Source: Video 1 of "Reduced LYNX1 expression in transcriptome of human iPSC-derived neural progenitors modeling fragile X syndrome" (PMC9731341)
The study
The authors make neural progenitors from induced pluripotent stem cells of male fragile X patients, who lack the protein FMRP, and of control males. They grow them as neurospheres (floating cell clusters), compare gene expression, and test a neutralizing antibody against tissue plasminogen activator (tPA).

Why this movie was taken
It is one of a set of clips of representative neurospheres, untreated or given tPA antibody (200 ng/ml) at plating, from control line HEL11.4 and fragile X lines HEL70.3 and HEL100.1. The file has no descriptive caption or label, so its line and treatment are not certain; by file order it may be untreated control HEL11.4. Single-panel, label-free phase contrast in a Cell-IQ incubator microscope; no fluorescent markers. Neurospheres were plated in medium without mitogens, which allows attachment and differentiation. Recordings began 2.5 h after plating and ran up to about 24 h. Frame interval and scale are not given; 56 frames.

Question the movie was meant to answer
How do the shape and size of the neurosphere and its cells change, if at all, during the first day after plating?

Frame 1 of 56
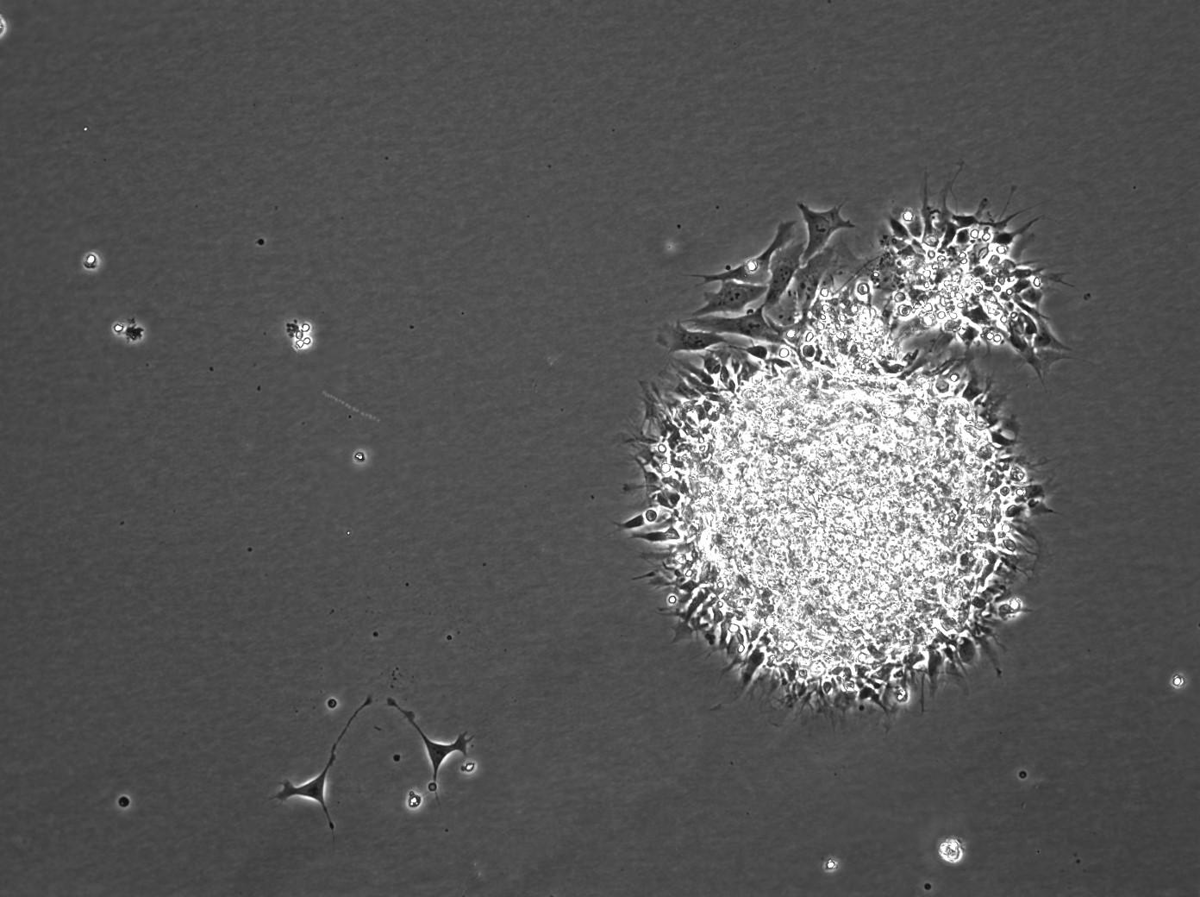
A neurosphere is a floating ball of neural progenitors held together by cell-cell adhesion and, in culture, kept dividing by mitogens. Once it settles on an adhesive surface without them, progenitors at its rim typically bind matrix through integrins, push out actin-driven protrusions and migrate outward, often along radial glia-like processes, while some begin differentiating into neurons and glia. tPA, a secreted protease that activates plasminogen, can loosen matrix and affect migration and process growth; the wider study asks whether loss of FMRP alters this behaviour and whether blocking tPA changes it. This clip's line and treatment are uncertain.

Here the sphere has already attached. Its core is still many cells thick, so it scatters light too strongly for single cells to be resolved, but cells around the whole rim have flattened and point short, tapering processes outward. A smaller aggregate beside it has spread further relative to its size, and between the two several broad, flat cells have crawled onto the substrate, perhaps glia-like or less committed progenitors; shape alone cannot say. Two isolated cells far from the sphere carry long, thin processes, showing that the surface supports adhesion without neighbours. Scattered round, bright cells are unattached, dying or possibly dividing.

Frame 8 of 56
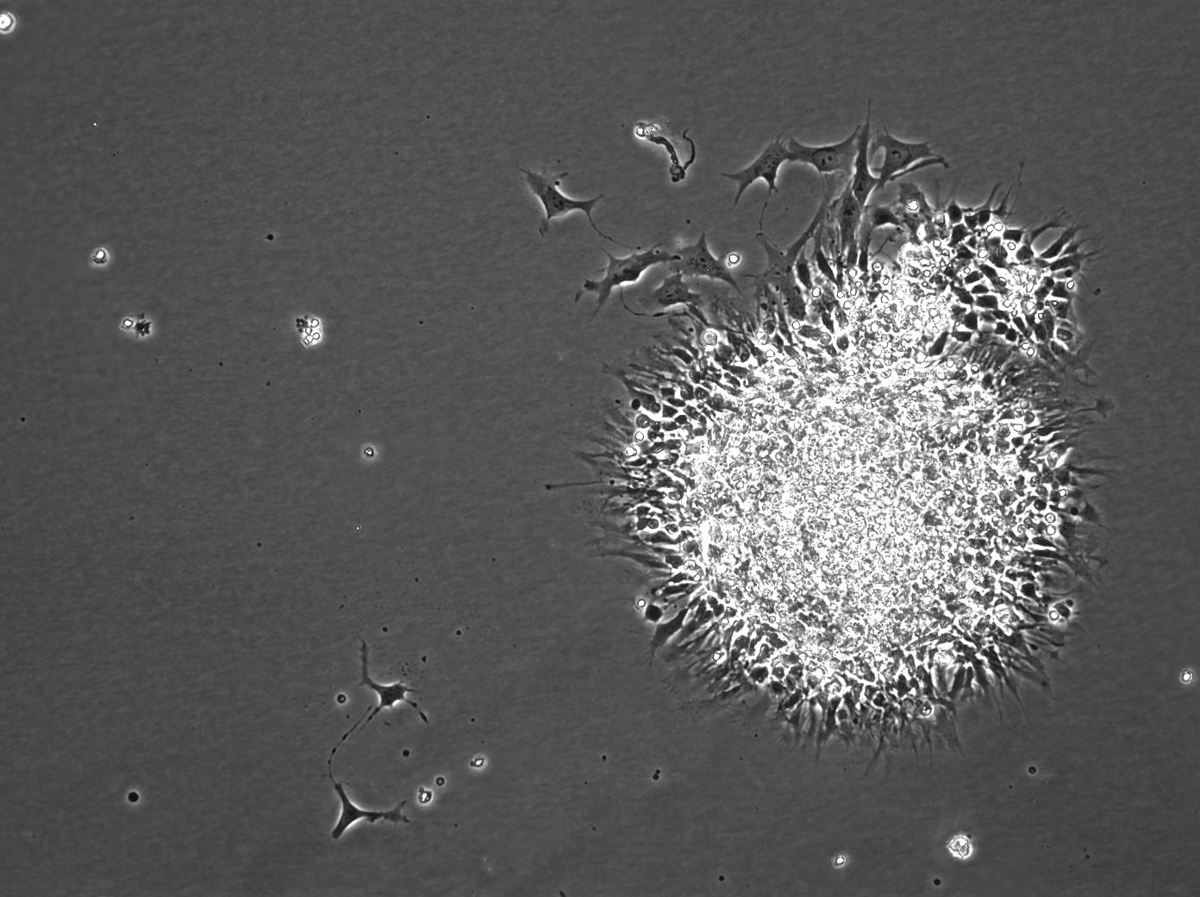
The neurosphere is spreading as cells trade cell-cell adhesion for grip on the substrate. Its rim widens steadily all the way round, and cells there are longer, more clearly separated and aligned radially, as expected if actin protrusion and integrin traction pull them outward while they stay attached to neighbours behind. The thick core persists, so the larger footprint probably comes mostly from cells moving out of the pile rather than from division. At one side, a rim cell has extended a thin process with a swollen tip, perhaps an early neurite.

The smaller aggregate is flattening until single cells become visible, and its margin is joining the main sphere's. The broad, flat cells behave differently: they break contact, crawl farthest and repeatedly change shape, one now lying well clear of the sphere. The two isolated cells also move and redirect their processes without heading for the sphere, so motility here does not require neighbours. None of this identifies line or treatment.

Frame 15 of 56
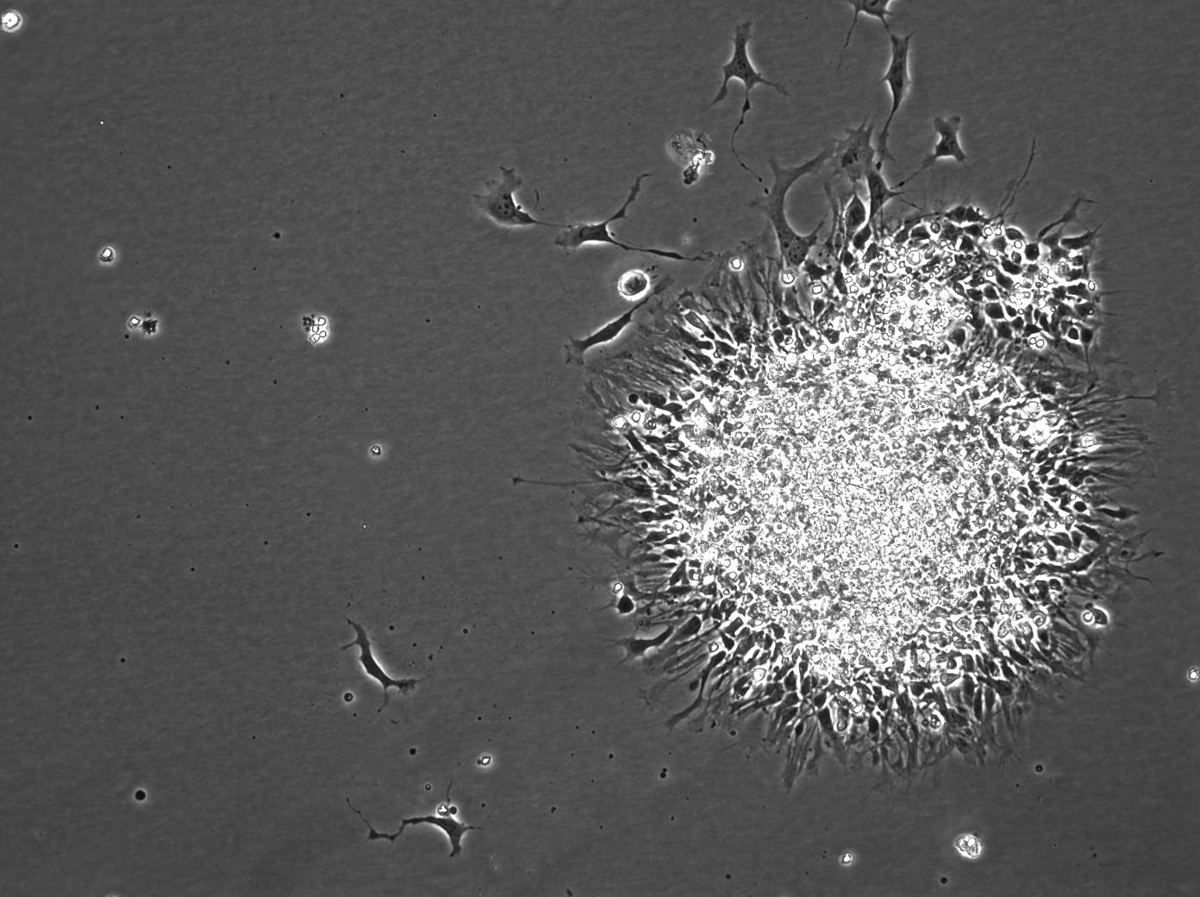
The neurosphere keeps thinning into a carpet: more cells at the edge of the core have spread enough to be told apart, and the radial fringe has lengthened, most clearly on the side below the smaller aggregate, where some processes now reach well past their neighbours. The process with the swollen tip advances about one and a half times as far as the rim behind it, so it is both riding outward with its base and elongating, as a neurite or a leading process would.

The broad cells scatter fastest. Several leave the cluster with long trailing processes, consistent with the front advancing before rear adhesions release. One beside the sphere has just rounded into a large, bright-edged ball, probably entering mitosis; detachment or early death could look the same until it divides or respreads. Another, at the margin between the two aggregates, was round for a single time point earlier in this interval, but its successors could not be traced. If such cells divide, some proliferation persists without added mitogens.

The two isolated cells, at first joined through a thin process, separate and reshape, so their contact did not become a stable connection. The lower one reaches two small round bodies lying on the substrate, one of them refractile, and starts to drag them along, so it adheres strongly to cell debris.

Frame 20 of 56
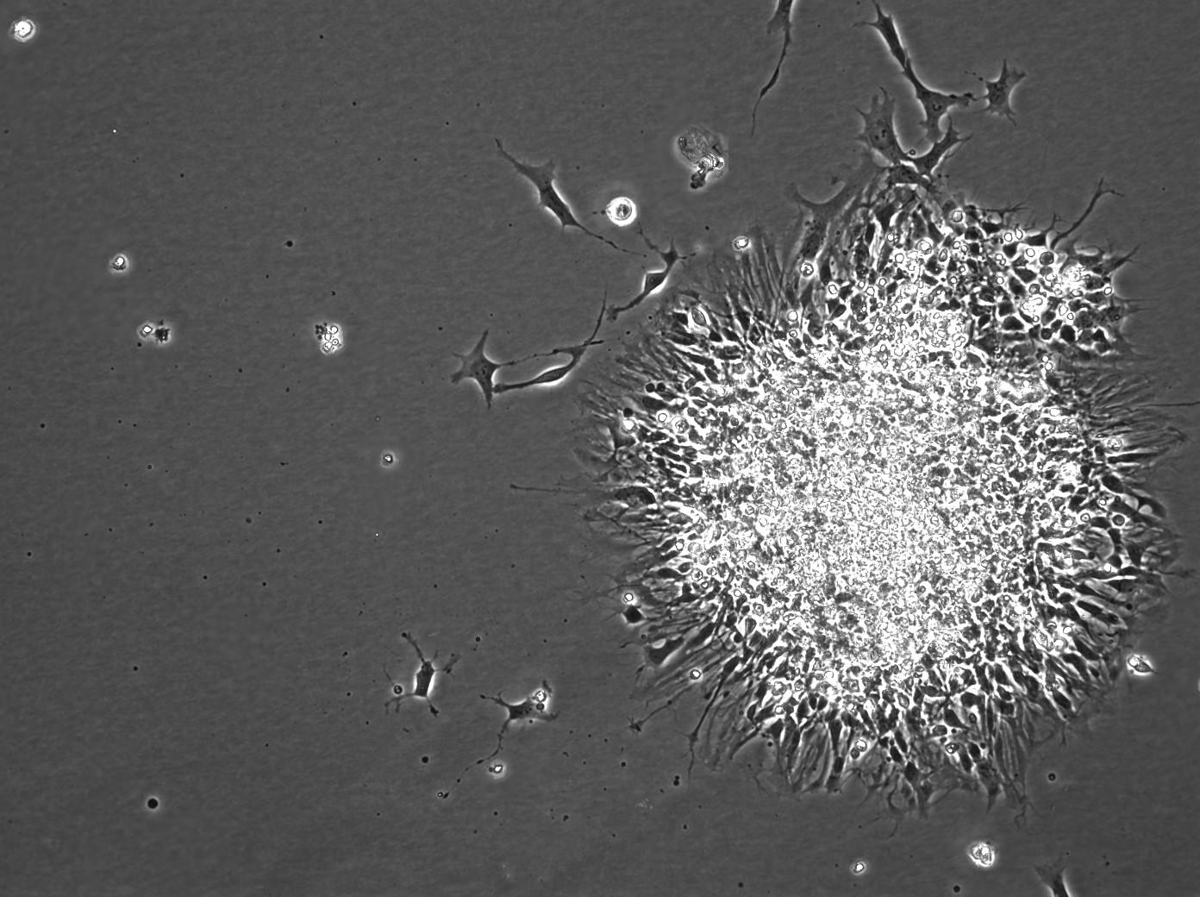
The broad, scattering cells are apparently still dividing after plating without mitogens. The rounded cell beside the sphere is gone by the next time point and two spread cells lie in its place, raising the local group from four to five. This favours mitosis over the death or detachment left open earlier, although cytokinesis itself fell between frames. A second ball appears for one time point among the broad cells at the smaller aggregate's margin, but its successors cannot be followed in the crowd. At the end, one of the five beside the sphere loses its processes and rounds into a similar bright ball, possibly another cell entering mitosis.

These cells form brief contacts, then reshape and move on, perhaps through contact-guided repolarization. The two isolated cells likewise touch again and part; the lower one, still carrying its refractile body, has crawled closer to the sphere, which could be chance rather than attraction. The upper one touches a small round particle that had lain still until now.

The neurosphere itself continues slow, collective spreading: radial processes lengthen and more flattened cells emerge around the opaque core. The possible neurite still gains on its rim, but its tip slows and pauses over the last time points, so its growth is intermittent.

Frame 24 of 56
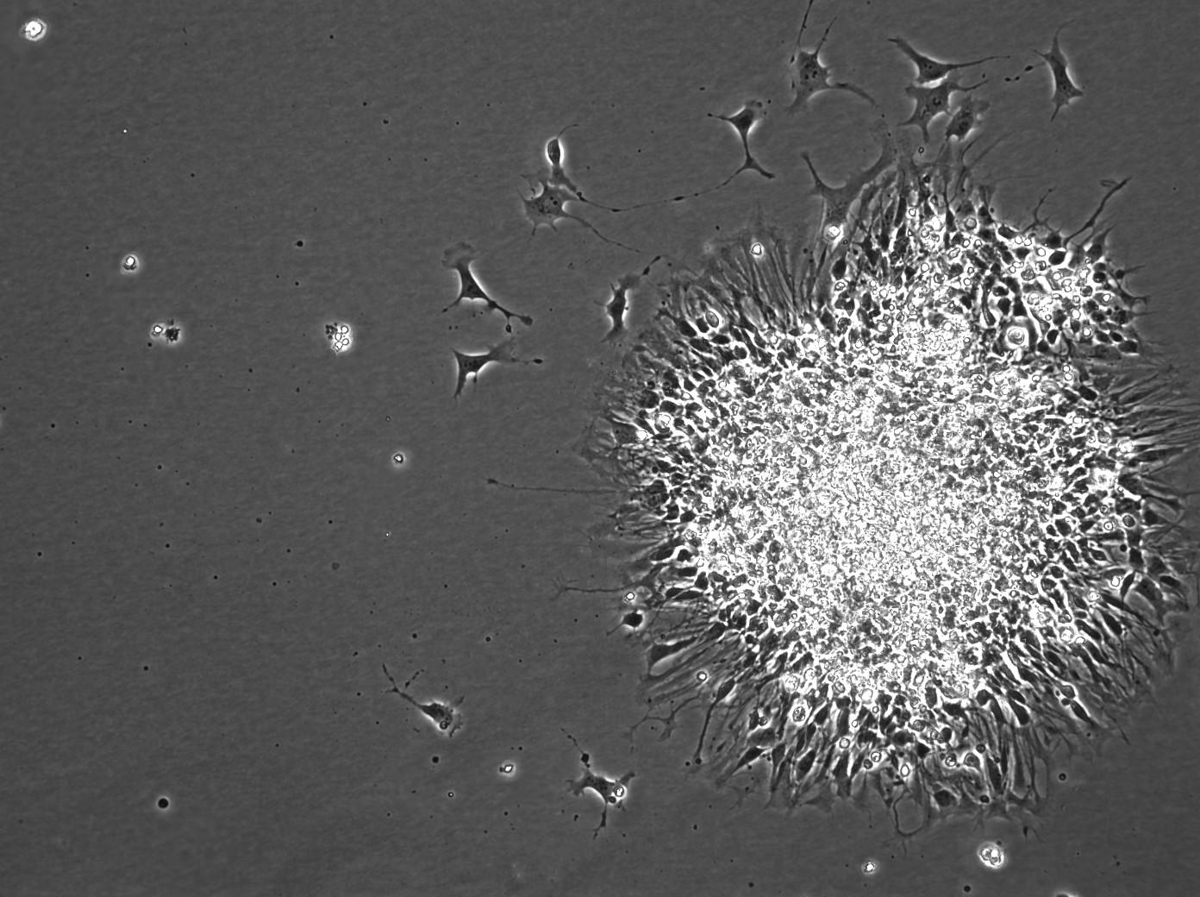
The scattering cells have probably divided again. The rounded cell beside the sphere is replaced almost at once, and the local group rises from five to six. One cell then crawls away but stays linked to the others by a thin, beaded thread, perhaps a stretched daughter-cell bridge or a retraction fibre. Cytokinesis itself was not captured, so a cell arriving from the rim remains possible.

The two cells that lay in contact nearby peel apart, and those above the smaller aggregate lose most of their hold on it. This fits weak cell-cell adhesion and short-lived contacts. The lower isolated cell travels mainly alongside the sphere with its refractile body in tow, weakening the idea of attraction. The upper one now carries the small particle it touched earlier.

The possible neurite resumes its advance at about twice its earlier pace while the rim beside it hardly moves, so the pause was temporary and tip-driven extension is likely. The rest of the rim spreads only modestly. A large, ring-edged cell with smaller bodies inside its outline appears where the two aggregates join; it could be mitotic, swollen or engulfing another.

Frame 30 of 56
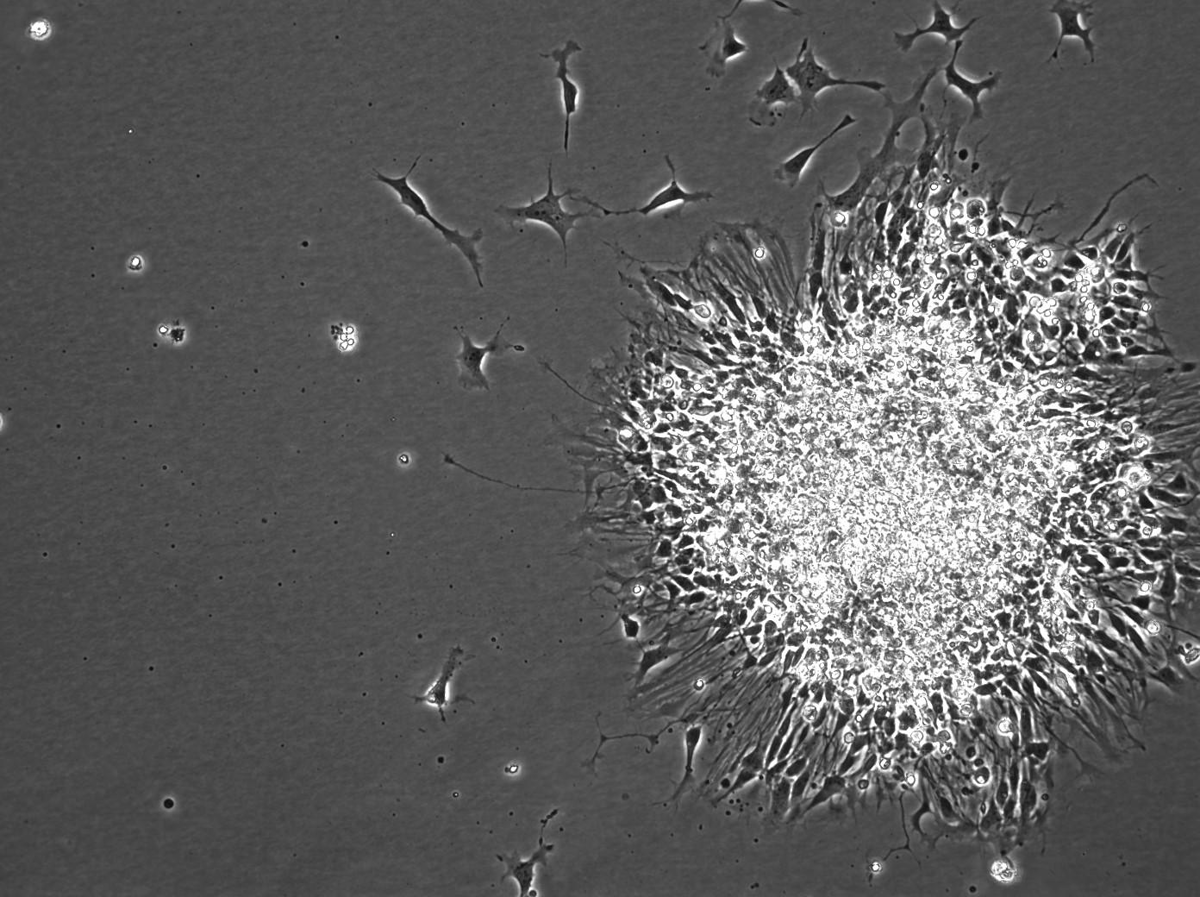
Division among the broad, scattering cells is now shown almost directly. Above the smaller aggregate, one cell rounds into a bright ball, then becomes two touching balls, and two spread cells occupy the spot at the next time point. That doublet is what cytokinesis followed by respreading would produce, so at least these cells remain in cycle without added mitogens. It also makes mitosis the likelier reading of the earlier rounding events.

The group beside the sphere spreads farther apart; the member nearest the rim moves out to join the others, still without settling into lasting contacts. The lower isolated cell crawls away from the sphere, giving no support for attraction.

The possible neurite keeps lengthening and bends, its tip moving about twice as far as the rim, strengthening the case for tip-driven growth. A second thin process now projects nearby, and the branched one on the lower rim, already present earlier, reaches farther out; whether these are neuronal needs a marker. Elsewhere the sphere continues its slow radial spreading around a thick core. The ring-edged cell is no longer distinct, its fate unresolved.

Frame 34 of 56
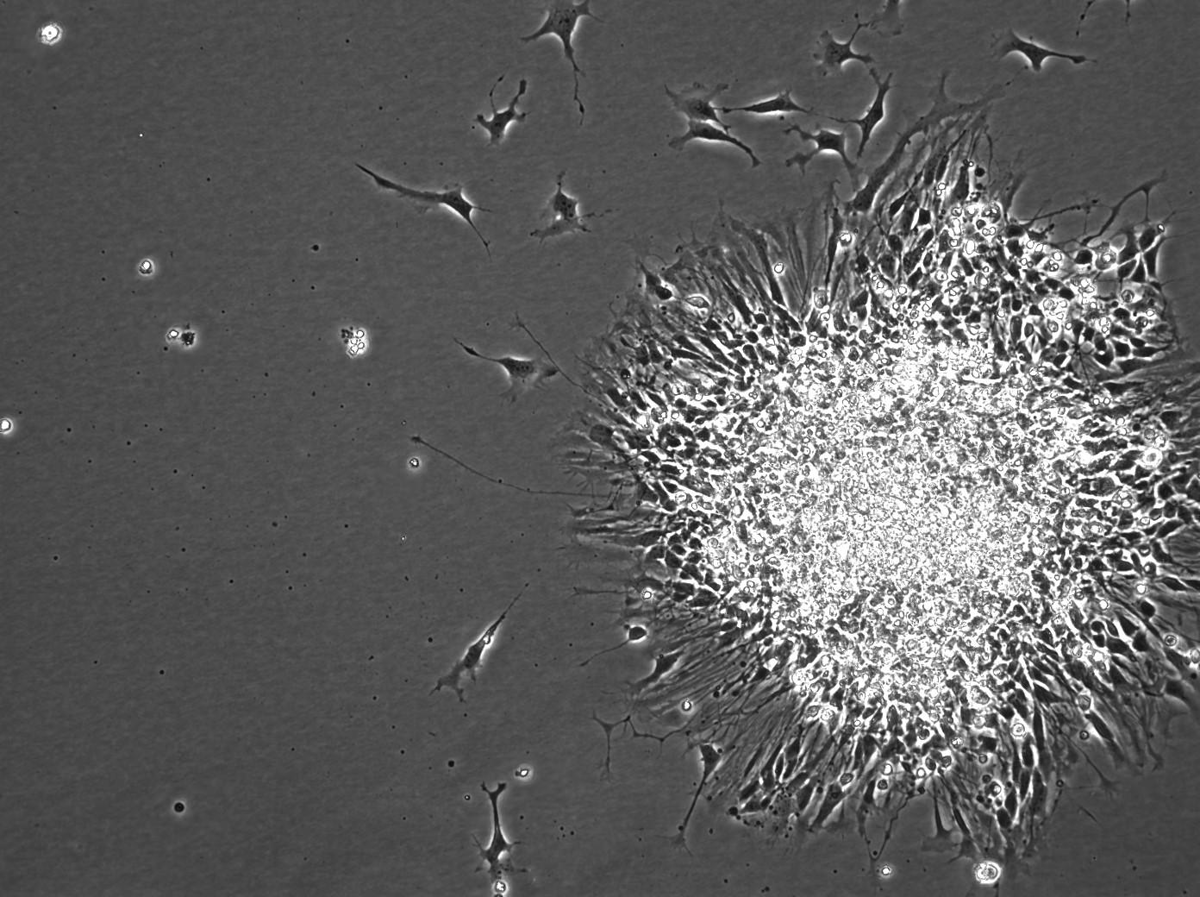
The scattering cells probably divide once more. Above the smaller aggregate, one cell draws in its processes, rounds into a bright ball, then is replaced at the next time point by two close, spread cells, raising the local group from six to seven. Cytokinesis falls between frames, but retraction, rounding and paired respreading in that order argue for mitosis over death. The neighbouring scatterers again touch, part and change direction, consistent with weak adhesion.

The possible neurite is the clearest directed growth: its swollen tip, probably a growth cone, advances by roughly a quarter of the process's length while the rim behind it hardly moves, so tip extension rather than cell-body movement is doing the work. The second thin process also lengthens and now passes a crawling cell without obvious retraction. On the lower rim, one compact cell has put out a new slender process and another has lengthened its own, so polarization is spreading among rim cells. Their neuronal identity remains unproven.

The thick core is essentially unchanged, so shape change remains concentrated at the periphery.

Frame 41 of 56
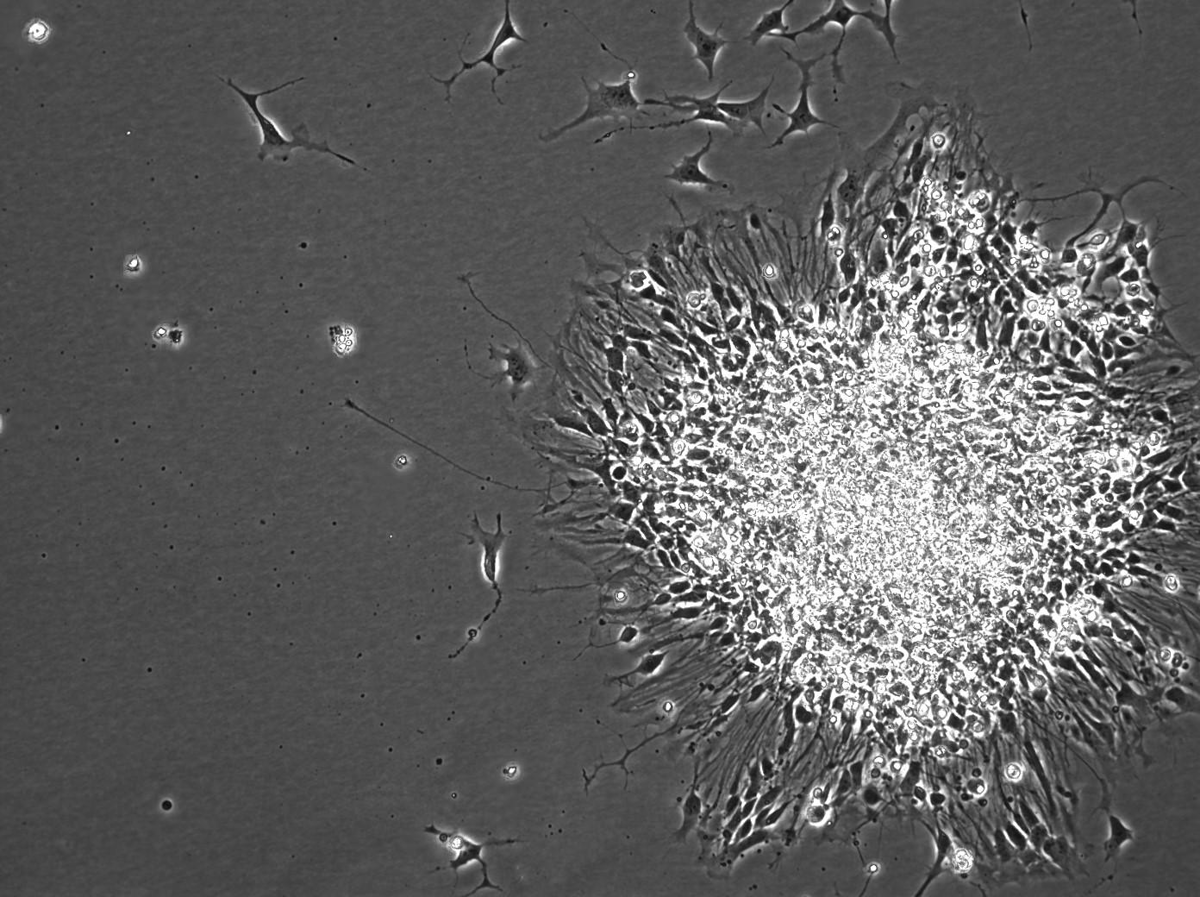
A compact cell in the neurosphere's own rim has divided. Near the lower edge it rounds up, then shows two dark parallel plates, as sister chromatids would look when separating at anaphase, and two ordinary compact cells lie there at the next time point. Division is therefore not limited to the scattering cells, and rim growth need not come from migration alone.

The rim moves outward, most clearly on the side carrying the long processes, while the thick core and the band of resolvable cells around it change little. The possible neurite still advances steadily at its tip, but its rim now follows, so only part of this gain is elongation. The second process also lengthens and persists while a crawling cell wanders off and returns beside it. On the lower rim, a cell body now lies where its long process had extended, suggesting the process led migration rather than becoming an axon.

Scatterers continue to disperse without a clear new division. The upper isolated cell reverses course, trailing a beaded tail that holds the particle it picked up earlier. The lower one still carries its refractile body, at one point on a thin strand well away from the cell, so the body is tethered to its surface rather than enclosed.

